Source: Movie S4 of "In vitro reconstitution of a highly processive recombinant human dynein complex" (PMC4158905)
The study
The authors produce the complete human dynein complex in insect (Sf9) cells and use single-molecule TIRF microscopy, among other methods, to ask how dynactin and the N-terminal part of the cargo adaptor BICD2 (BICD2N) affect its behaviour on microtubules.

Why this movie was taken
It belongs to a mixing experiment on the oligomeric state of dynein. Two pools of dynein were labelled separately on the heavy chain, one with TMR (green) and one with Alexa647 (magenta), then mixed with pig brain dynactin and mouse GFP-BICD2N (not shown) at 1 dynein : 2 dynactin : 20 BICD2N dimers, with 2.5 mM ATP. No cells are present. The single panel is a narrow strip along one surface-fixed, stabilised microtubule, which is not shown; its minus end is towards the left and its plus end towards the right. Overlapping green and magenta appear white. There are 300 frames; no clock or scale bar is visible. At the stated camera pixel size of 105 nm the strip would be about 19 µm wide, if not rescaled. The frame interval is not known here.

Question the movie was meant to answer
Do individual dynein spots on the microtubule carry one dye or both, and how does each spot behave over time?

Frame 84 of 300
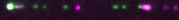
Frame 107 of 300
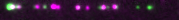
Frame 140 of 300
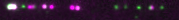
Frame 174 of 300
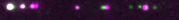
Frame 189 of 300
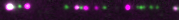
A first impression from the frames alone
Multi-dynein assemblies may form on the microtubule by encounter and later move as one. Frames: in at least two of the four persistent two-dye movers, the dyes were first seen apart and came together on the lattice. They then moved with both dyes for tens of frames while other dyneins passed through. Most other encounters separated within a few frames. Knowledge: dynactin can hold a second dynein with some adaptors, and BICD2 is thought to favour one. Inference: a single-dynein complex on the microtubule might capture a second dynein, or sticky dyneins may aggregate there. This differs from assembly before landing.

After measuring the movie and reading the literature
Two dyneins meet on a microtubule, travel together
At one of the two sites the reader named, green dyneins were seen arriving at a magenta dynein already sitting on the microtubule, and a green and a magenta signal then stayed together and later moved off together, although the green partner may have been swapped on the way and what holds them together is unknown.

What could not be tested comes first: there is no dynactin or BICD2N label, magenta brightness is saturated, and no second two-colour movie exists in the set. The cause of any pairing is therefore untested.

Dynein is a large two-headed motor that becomes strongly processive with dynactin and an adaptor such as BICD2N. This movie asks whether moving spots hold one dynein or several by mixing green (TMR) and magenta (A647) motors. The reader named two sites where dyes seemed to meet on the microtubule and then move as one. One of the two holds up.

At the mid site a magenta dynein appears in frame 79 with no green. At frames 89-93 two greens wander in from either side; one stays. Afterwards a green and a magenta signal hold a fixed separation with a scatter of about 16 nm in the 128 of 207 frames where both could be isolated. Long pairings number 7 episodes, all from two objects, against 0.1-0.3 when one channel is shifted. Because the green is seen arriving, blinking, bleed-through and pre-assembly do not explain it.

Several measurements narrow the claim. At frames 189-205 two more greens pile in and one leaves, so the green may have been swapped. Before that the pair hardly moved; the shared run of about 1.7 um comes after. Either way the final green was one seen arriving along the microtubule. Ten later bouts of extra green added none for good, and at another site the dyes met and parted. Lasting pairing is thus the exception.

The left complex is weaker. A green runner stops in frame 140, but the magenta that travels with it appears there in that same frame, not from a tracked neighbour. Landing, dye switching-on, or arrival of a ready-made pair all remain possible.

Two dyneins on one dynactin is an established arrangement. The nearest paper I opened (PMC6056235) reports two-colour BicD complexes that are fast, whereas these creep at 8-160 nm/s, and the source paper saw 6% double spots without dynactin or BICD2N. Sticking is at least as likely as a specific complex.

Fig 4C matches this movie and shows the magenta-then-white track; its arrowhead marks the left complex. The text counts double spots and allows some oligomerisation, but in the passages read does not say how they arise. What remains new is one visible encounter giving a lasting association on the track. It is a mild caution for counting: a white spot need not have been an oligomer in solution.

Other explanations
1. Random overlap or shared lattice trap. Against: 2 long-lived objects against 0.1-0.3 long episodes by chance, and shared movement of about 1.7 um late. For: in f94-188 the pair hardly moves (about 1.5 px). About 7% for mid.
2. Dye dark states. Against at mid: visible green path. For: A647 at mid drops for about one frame (f229, peak about 190 to 32) and the gliding buffer contains 2-mercaptoethanol (the motility buffer is given only as having an oxygen scavenging system). About 3% mid, 20% left.
3. Pre-formed two-dye complex landing. Excluded for mid. Left: the green runner would have to vanish in the same frame; about 25%. A647 landing on the TMR dynein about 45%; nearby A647 captured within one frame about 10%.
4. Bleed-through. Against: A647-only spots, including mid before f91, have background green.
5. Non-specific sticking. Not excluded and at least as likely as a specific complex; supported by the 6% control doubles. Differs in mechanism, not in formation on the lattice.
6. Partner exchange at f189-205. Not excluded, about 50%. The record would then be two associations of about 22 s each, both formed by encounter.

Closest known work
Nearest opened: PMC6056235 (Sladewski 2018). Same: two-colour dyneins moving together in a BicD complex. Different: reconstituted before imaging, fast (0.63 um/s) with longer runs; no capture on the lattice in the passages read. It also cites Grotjahn 2018 (>97% of microtubule-bound DDB/DDH with two dyneins) and Urnavicius 2018 (18% for BICD2N). Left as new: only seeing the second dynein arrive along the microtubule, at one site.
PMC5988349 (Urnavicius 2018): tried, not available. Grotjahn 2018 not opened.
PMC7615804 (opened): JIP3-LIS1 structure, infers dynein-B recruitment as an assembly step; no live event.
PMC10632352 (opened): Lis1/Nde1 and two-dynein recruitment inferred from run frequency and velocity.
PMC5413349, PMC5686545 (opened): no merging of two dyneins in the passages searched.
PMC13193984 (opened): review; two dyneins per dynactin improve movement.

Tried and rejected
- Early automatic trackers jumped to passing spots or fell behind; e.g. a check gave a mid displacement correlation of only 0.36 and a check gave no usable late values. Replaced by waypoint-guided fits, which share a path between channels and so inflate correlation.
- Site right of centre (f117-176): dyes mostly 1.2-2.7 px apart, and the magenta then leaves the green behind. Counts against: meeting does not always give a lasting pair.
- Right-edge two-dye mover (f181-290): A647 alone f177-179, weak green from f181; separation SD 0.72 px, step correlation 0.898, crowding and edge. Not counted.
- Calling the left A647 arrival too improbable for chance: rejected; at least 14 fresh A647 appearances and about 10 green spots per frame make a few such landings expected by my estimate.
- Single-colour S3: kymograph viewed, merges not scored.
- A647 brightness as a count: saturated.

